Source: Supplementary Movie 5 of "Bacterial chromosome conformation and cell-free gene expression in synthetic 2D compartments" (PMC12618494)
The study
The authors trap E. coli cells in flat microfluidic compartments, lyse them in place so that their chromosomes are left in the compartment, and study the proteins on the DNA, cell-free gene expression and chromosome shape.

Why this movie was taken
It belongs to the experiments on chromosomes treated with a protease. E. coli MG1655 rpoC-HT cells carry a HaloTag on the β' subunit of RNA polymerase, labelled before loading with the far-red dye MaP655-Halo; the grey signal reports this tagged protein, not DNA. Cells sit in a large diamond-shaped compartment (about 100 × 70 × 1.5 µm), after lysozyme treatment in sucrose buffer. The sucrose buffer is exchanged by flow for a hypotonic lysis buffer containing Proteinase K, a non-specific protease. A companion movie shows lysis without the protease. Single panel, widefield fluorescence; the printed clock (h:mm:ss) runs from 0:00:00 to 0:11:32, about 2 s per frame. Scale bar 15 µm.

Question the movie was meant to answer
What happens to the labelled RNA polymerase signal of the cells, and when, as the buffer is exchanged for lysis buffer with Proteinase K?

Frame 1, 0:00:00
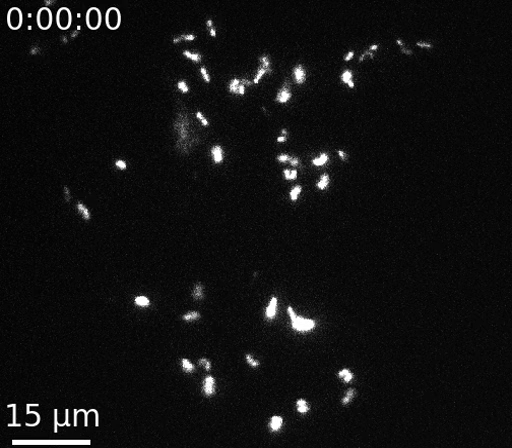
These E. coli carry their RNA polymerase labelled on the β' subunit, and most of that polymerase is still packed inside individual cell bodies. In living E. coli most polymerase is on the chromosome, transcribing or bound non-specifically, so its signal normally follows the nucleoid. Here it forms compact bodies about 2–4 µm long, several of them two-lobed, probably because a cell holds two separated or segregating nucleoids.

Lysozyme has cut the peptidoglycan, leaving the envelope weak, while sucrose balances the cytoplasm's osmotic pressure. The rounder, plumper bodies fit cells part-way to spheroplasts, although the wall and membrane are not labelled. The cells differ widely in brightness, perhaps through uneven dye uptake, polymerase content or earlier leakage.

One object in the upper group is different: a faint cloud, roughly 5 by 9 µm, much larger than a cell. It is probably a cell that has already lysed, with residual polymerase on its expanded chromosome, but DNA is not imaged.

The hypotonic buffer should remove the osmotic support and burst the cells, giving Proteinase K access to the polymerase. The movie asks when each cell loses its signal, and whether any polymerase stays on the released DNA. Signal loss alone will not separate digestion from escape by diffusion.

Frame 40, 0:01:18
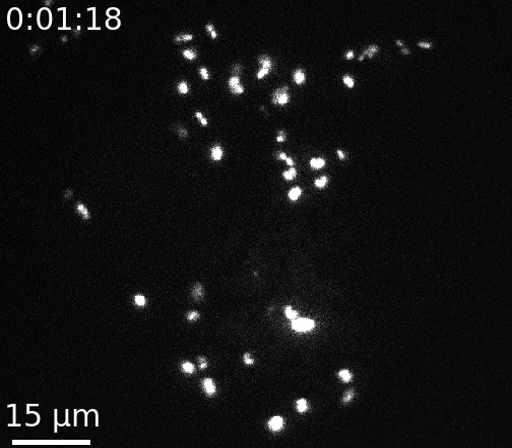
The first intact cells have now lysed, and most of the others have begun to round up, as expected when hypotonic buffer replaces the sucrose. Two bright cells, the elongated one beside the brightest body and an isolated one on the left, keep their polymerase until 1:16 and have both lost it by 1:18, one leaving only a faint smear. A dim haze in the lower middle is probably labelled polymerase, or fragments carrying the dye, diffusing out. Such abrupt loss fits envelope rupture. In the protease-free companion movie, bursting cells instead leave textured polymerase clouds that spread and last for minutes; none forms here, so Proteinase K probably digests the polymerase as soon as it is exposed.

In many survivors, U-shaped or tapered bodies have become rounder, probably as water enters and the weakened wall yields. Slight defocus also broadens them, so swelling itself is not established.

The large cloud changed earlier: steady until 0:44, it loses its diffuse polymerase by 0:52, before any intact cell empties, and a faint two-lobed body about 2 µm long remains at its lower end. The summed signal falls by more than half, so this is loss, not just DNA compaction. It fits an already-open cell whose exposed polymerase the arriving protease reached directly; the small body may be a separate intact cell.

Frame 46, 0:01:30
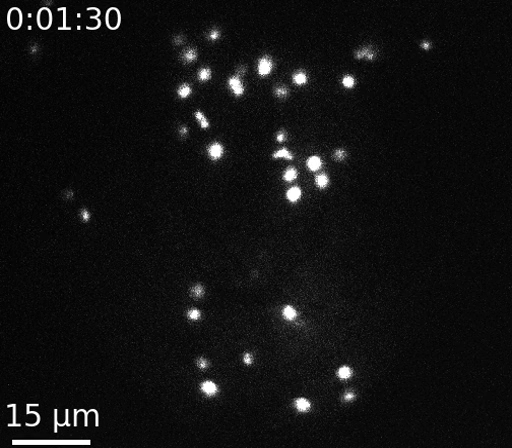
Lysis is now spreading cell by cell, and each rupture empties a cell of most of its polymerase within one or two 2 s frames. The lowest cell dims and is only a smear by 1:24. The isolated cell at lower left is intact at 1:26, and by 1:28 a faint residue sits in a diffuse halo that is gone by 1:30. The brightest body collapses between 1:28 and 1:30, leaving a weak smear and haze while its neighbour survives, and a bright cell in the lower-left trio empties in the same interval. The halo fits freed polymerase or dye-bearing fragments diffusing several micrometres in seconds, so envelope failure probably sets the timing. Without protease, the companion movie's polymerase stays on the spreading chromosomes for minutes, so Proteinase K is probably what removes it this fast.

One cell empties only in part: the elongated cell on the far left loses about 40% of its signal between 1:24 and 1:26 and then holds steady. A single step with a stable remainder fits the bursting of one of two adjoining cells or compartments better than a slow leak.

Survivors continue to round up, with two-lobed bodies merging into single ones, as expected if the weakened wall no longer holds the rod shape and the polymerase redistributes inside. The staggered timing probably reflects differing wall damage.

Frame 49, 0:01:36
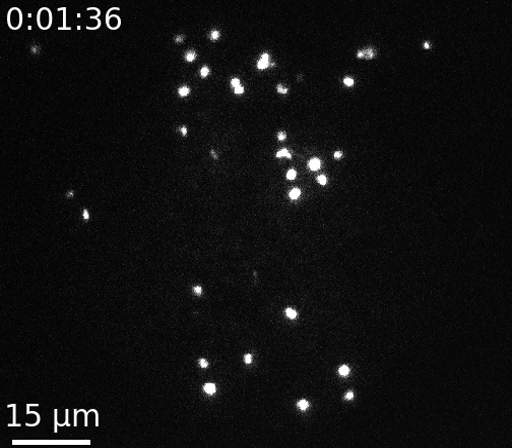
Envelope rupture continues at about one cell per frame, and each failure remains private to that cell. The slender two-lobed cell in the upper-left group is gone by 1:32, a rounded cell in the top row by 1:34, and two more by 1:36: the bright round one below that group and one of the left-hand pair lower down. Their neighbours keep their signal, so focus or bleaching cannot explain the losses. The two-lobed cell emptied without first becoming round, so a local wall breach is probably enough.

The bright round cell leaves a short streak with about a sixth of its signal, perhaps polymerase still on DNA or trapped in envelope debris. Proteinase K may be digesting it, but that is not yet visible.

Survivors look smaller and crisper at 1:36 because focus improved, so this is not shrinkage. In focus they are still clearly rounder than at 1:04: the typical body has shortened from about 3.2 to 2.5 µm, while its projected area is almost unchanged. The rounding is therefore real, as a rod relaxing toward a spheroplast should show, but the apparent enlargement around 1:30 was mostly defocus.

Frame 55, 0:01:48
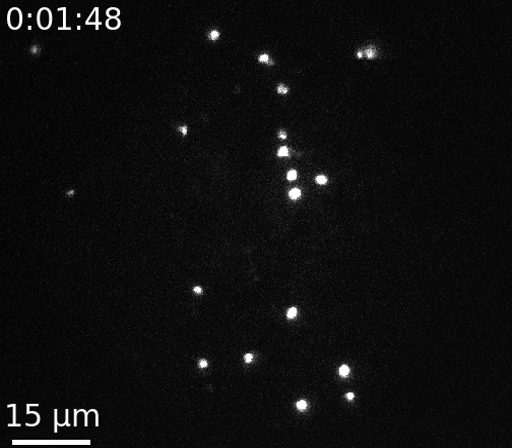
Lysis has accelerated: about eleven bodies lose their polymerase in 12 s, four of them between 1:42 and 1:44. Most losses are in the upper groups; lower down only one bright cell empties, perhaps because the hypotonic buffer arrives unevenly or the walls differ in damage. The brightest cell of the central cluster goes by 1:38 in a brief haze, while adjoining cells stay bright.

Two upper-left neighbours draw together by about 1 µm, then have both burst by 1:46, leaving a diffuse patch that itself vanishes within 2 s. That speed fits polymerase or dye-bearing fragments escaping by diffusion, rather than polymerase left on DNA. The large top-row cell loses only part of its signal, so perhaps it was two adjoining cells, one of which burst.

The streak left by the round cell emptied at 1:36 condenses to a compact point by 1:38–1:40, holds its signal steadily to 1:46 and is gone by 1:48. A level signal that ends within one frame does not look like gradual digestion of exposed polymerase. It fits polymerase held in a small closed envelope remnant that then burst, although being swept away would look the same.

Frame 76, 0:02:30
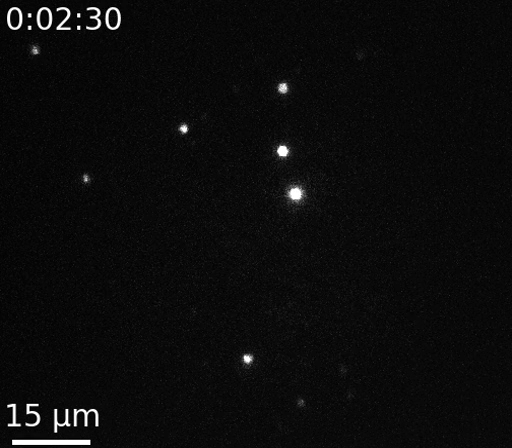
Lysis has now emptied most of the remaining cells. Thirteen of about twenty polymerase-filled bodies go, nine of them by 2:08, then roughly one every 5 s. The slowing partly reflects how few are left, and probably also a sturdier, less-digested wall in the survivors.

The lower central cell shows the release best: full at 2:00, it is a faint cloud several micrometres wide at 2:02 and almost gone by 2:04. Without protease, the companion movie's clouds keep spreading and last for minutes, so this rapid disappearance is the clearest sign that Proteinase K frees the polymerase or its labelled fragments from the DNA.

Some polymerase stays behind. A cell near the bottom falls to about a tenth of its signal by 1:56 and keeps that residue through 2:30. The upper central body steps down to a smear by 1:56, which holds nearly level to 2:28 and is lost by 2:30 within one frame. These plateaus and steps fit polymerase shielded in closed envelope remnants, the second of which finally burst or was swept away, better than steady digestion.

Intact cells keep their signal beside emptied neighbours, so their envelopes probably still exclude the protease. One dim body on the left drifts about 4 µm, so it is not firmly anchored.

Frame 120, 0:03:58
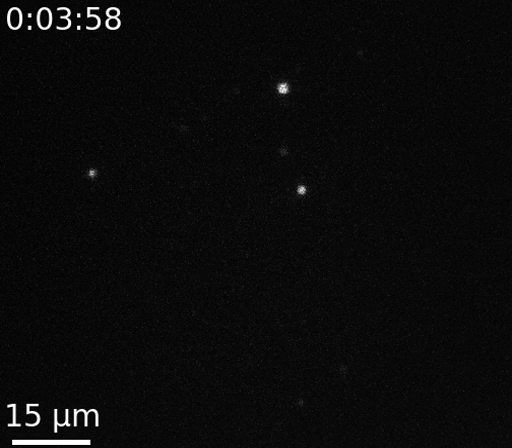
Four of the seven polymerase-filled bodies empty, and then lysis pauses: three go between 2:34 and 2:38, the bottom one between 3:02 and 3:04, and no more fail by 3:58. The three remaining bodies probably have sturdier walls or envelopes that resealed after a leak.

The brightest body loses about two-thirds of its polymerase in the same 2 s step as the bottom cell, though they lie more than 30 µm apart, so this is probably coincidence. It leaves a smaller, dimmer body about 1 µm away that then holds steady. Either one of two adjoining cells burst, or a single cell recoiled, leaked and resealed. The upper central cell keeps its signal throughout, so bleaching is not emptying its neighbours.

The middle cell keeps a faint, cell-sized residue that fades by about half between 2:38 and 3:10 and then levels off to 3:58. Some dye-bearing protein is therefore lost within tens of seconds, and some is probably shielded in collapsed envelope or stuck to a surface. No spread-out, chromosome-like polymerase cloud remains, whereas the protease-free companion movie still shows such clouds at this time. Together they fit protein stripped from the DNA by Proteinase K, though DNA is unseen.

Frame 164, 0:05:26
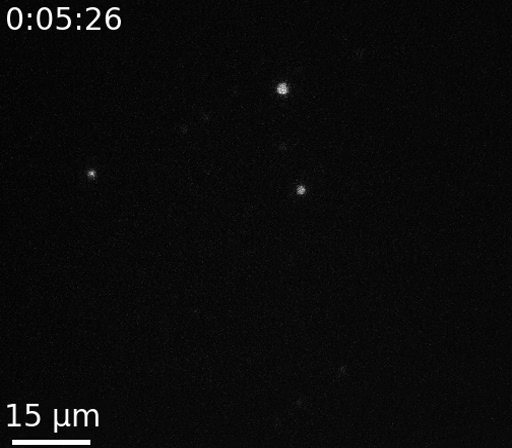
Lysis stays paused: the three remaining polymerase-filled bodies all last to 5:26, more than two minutes after the last rupture, with no sudden loss or escaping cloud. Their envelopes probably still keep Proteinase K away from most of the polymerase, so arrival of the lysis buffer alone is not enough to empty a cell. The left body's dip and recovery between 4:28 and 5:26 is mostly focus drift, not leakage and refilling, because the other bodies and the old residues dip with it. The lower central body ends about a fifth dimmer than at 3:58 and the upper central cell about a tenth dimmer; bleaching explains part of this, and a very slow leak may add to it.

The middle cell's residue has faded by about a third and shifted about 1 µm, so it is not rigidly stuck. Gradual loss over a minute or more, unlike the seconds-long emptying at rupture, fits slow digestion of trapped or poorly accessible polymerase, but detachment and bleaching remain possible. Faint specks persist at many other lysis sites, so clearance is incomplete.

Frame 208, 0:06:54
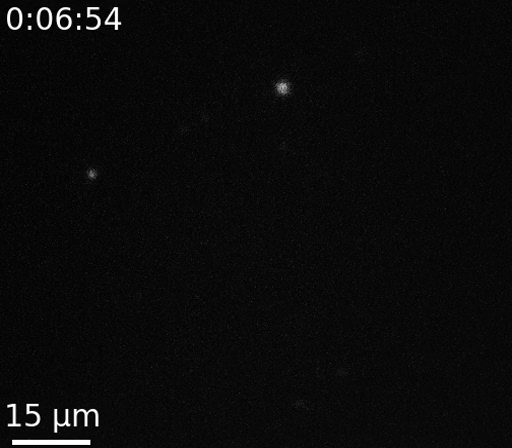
Lysis resumes: the lower central cell, one of three holdouts, empties almost three minutes after the previous rupture. It dims slightly from 5:56, drops to about a third between 6:00 and 6:02, and its remaining signal shrinks away over the next 4–8 s, with no body reappearing nearby. The upper central and left cells stay labelled, so bleaching or focus cannot explain the loss. Sudden envelope failure fits best, perhaps after residual lysozyme or Proteinase K slowly weakened a sturdier envelope under osmotic stress.

The short tail is informative: some polymerase stays at the site for a few seconds after the main loss, and no residue is left by 6:10. That fits protease already surrounding the cell clearing polymerase from the newly exposed chromosome. Without protease, the companion movie's released polymerase stays with the spreading chromosome for minutes, so simple dissociation probably would not be this quick; a residual leak from the broken envelope remains possible.

The two survivors broaden and dim slightly by 6:54, probably from focus drift, while the older residues barely change, so their clearance remains slow.

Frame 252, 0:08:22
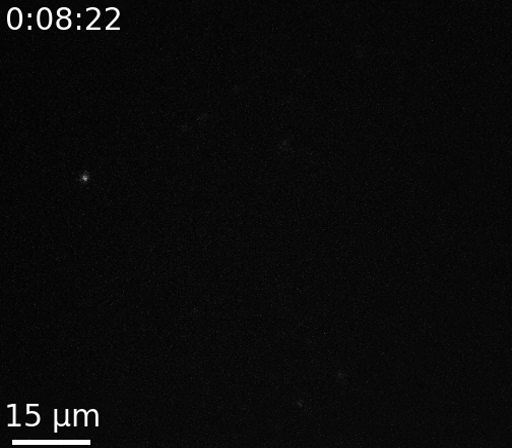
The upper central cell, the brightest and longest-lasting full cell, finally empties: it holds its polymerase at 7:14 and has lost it by 7:16, a little over a minute after the previous loss. Both survivors sharpen at 7:08, confirming that their earlier broadening was focus drift, and the left body stays bright through the loss, so bleaching cannot explain it. Sudden envelope failure again fits best. The cell survived minutes in hypotonic buffer, so its wall was probably weakened gradually, by residual lysozyme or by Proteinase K attacking envelope proteins.

Barely any signal is left after one 2 s frame and no residue remains, even briefly as a cloud. Polymerase on an intact, protein-coated chromosome would be expected to linger, as it does for minutes in the protease-free companion movie. Rapid stripping by protease already present is therefore the likeliest reading, although loss of the whole cell from its site would look similar.

Only the small left body still holds much polymerase. It creeps about 1.5 µm away from the other lysis sites and ends dimmer by about a third, more than the old residues do, perhaps through slow leakage added to defocus. Those residues stay barely detectable, so their clearance remains incomplete.

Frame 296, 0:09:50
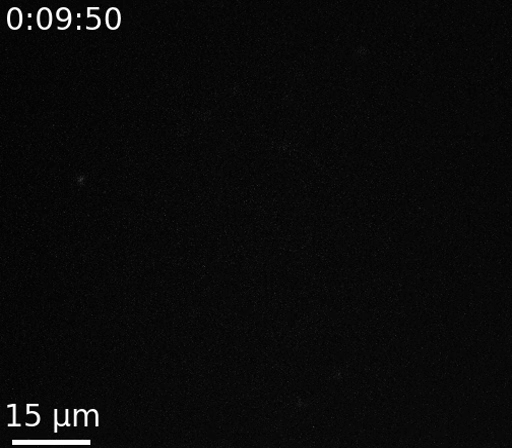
The last body holding polymerase dims gradually, with no sudden rupture. The left body stays compact until about 9:06, then weakens and broadens through 9:20 and 9:36 to a faint speck at 9:50, creeping about 1 µm further in the same direction, with no halo or smear around it.

This fade does not establish that the body is losing polymerase. Its image blurs as it dims, and the old residues, which have no reason to empty together, lose roughly a fifth to a third of their brightness over the same period, so the focus is drifting. The body itself loses more, about two-thirds, so it may also be moving up or down within the shallow compartment. A slow leak, or Proteinase K digesting polymerase trapped in a damaged cell, could contribute but cannot be separated from defocus here. Bleaching probably adds little, since intact cells earlier lost only about a tenth over several minutes.

The other residues remain at the edge of detection, so almost all labelled polymerase has left the lysis sites, though the chromosomes' fate is unseen.

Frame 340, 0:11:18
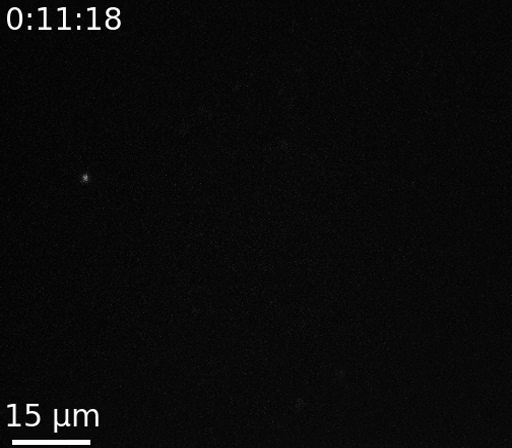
The last body still holds labelled polymerase. The left body stays weak and blurred from 9:50 to about 10:42, then sharpens and brightens from 10:48 to a compact spot about 1–2 µm across at 11:04 and 11:18. The cells were dye-labelled before loading, so this body is very unlikely to be gaining newly labelled polymerase. It more likely came back into focus, by stage drift together with its own movement within the 1.5 µm deep compartment: the old residues also become fainter around 10:20 and recover by 11:04, but less strongly. Its signal returns almost to what it was at 8:22, so little polymerase was really lost in those three minutes.

The body also moves about 1 µm back toward the other lysis sites, so it remains loosely held. Keeping polymerase this long in protease-containing buffer fits a sturdy or resealed small cell that shields its protein, or a resistant aggregate. No other body reappears, so the earlier cell emptyings stand, and the few faint residues show that clearance is near-complete but not total.

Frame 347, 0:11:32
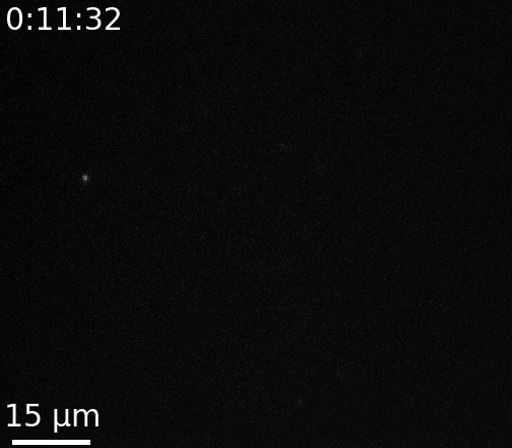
The system does not visibly change in these last 14 s: the left body keeps its polymerase as a compact spot in the same place, varying no more than frame-to-frame flicker, and the few old residues stay at the edge of detection. This body can be followed back to a dim two-lobed cell present at 0:00, and it never shows the sharp loss that marks lysis. It is therefore most likely a small cell that never burst, rather than an aggregate formed after lysis.

Over the whole movie, nearly every cell has lost its labelled polymerase, most between about 1:18 and 3:04, with two late losses near 6:02 and 7:16. Each cell emptied on its own schedule, so envelope failure probably set the timing. No lasting, chromosome-sized polymerase cloud remains. In the protease-free companion movie, cells also round up and burst, but their polymerase spreads with the released chromosomes and is still there more than ten minutes into the recording. Simple lysis and dissociation therefore do not explain the loss here, and digestion by Proteinase K is the likeliest cause. The chromosomes are unlabelled, so they may still be present.

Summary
In these lysozyme-weakened E. coli, sucrose balances osmotic pressure and the envelope keeps labelled RNA polymerase inside. At 0:00 the polymerase fills about 40 bodies, many elongated or two-lobed, probably following the nucleoids. One large faint cloud, probably an already lysed cell, loses its diffuse polymerase between 0:44 and 0:52.

As the hypotonic buffer presumably arrives, the bodies round up, and the first intact cells empty between 1:16 and 1:18. Cells then fail one by one, most by about 2:30, often within one or two frames and sometimes with a brief halo. Such abrupt, private losses fit envelope rupture, after which polymerase or dye-bearing fragments diffuse away. Some bodies empty in steps, and some sites keep residues that hold level and then vanish, or fade slowly, probably because envelope remnants shield the protein.

By 3:58 three bodies remain. Two empty late, near 6:02 and at 7:16, and the last still holds signal at 11:32. Its apparent fade near 9:50 was mostly defocus.

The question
The tagged polymerase leaves nearly every cell, and no lasting chromosome-sized polymerase cloud remains. Most cells empty between about 1:18 and 3:04, each at its own moment and usually within a few seconds. The frames at 0:00, 1:36 and 3:58 show the main loss; those at 8:22 and 11:32 show one compact survivor and barely detectable residues.

The protease-free companion movie shows what lysis alone does: cells round up and burst in the same way, but textured polymerase clouds spread from them, dim over minutes and are still present after 11 minutes. Set beside it, the seconds-long clearance here is best explained by Proteinase K digesting polymerase as soon as the envelope opens. Rupture probably sets when each cell loses its signal, and the protease why nothing stays on the DNA. The companion cells are more crowded and brighter, so this is a comparison of kind, not of exact rates. Neither buffer arrival nor DNA is imaged, so chromosome survival is unknown.

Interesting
1. Lysis times range from about 1:18 to 7:16 in one compartment, and one body never empties. The spread is certain; its cause is not. Wall damage, division stage or local buffer arrival could set it. Test with a wall label, a tracer dye in the buffer and varied lysozyme exposure.

2. The initial cloud loses its polymerase in about 8 s, almost half a minute before the first intact cell bursts. The summed signal falls, so this is loss and not just compaction; it may mark the moment the protease arrives. A small two-lobed body stays at the site, rounds up like other cells and empties only near 2:36, so it was probably a separate intact cell. Test with a DNA stain and a tracer in the buffer, with and without protease.

3. One small body holds polymerase to 11:32 although it moves several micrometres. It can be followed back to a dim two-lobed cell at 0:00 and shows no rupture step, so it is probably a cell that never lysed; in the companion movie of two other DNA-binding proteins with protease, three bodies also stay bright to the end. A resistant aggregate is less likely but not excluded. Test with a membrane dye and an impermeant DNA dye, then add detergent: a sealed cell should empty, an aggregate might persist.

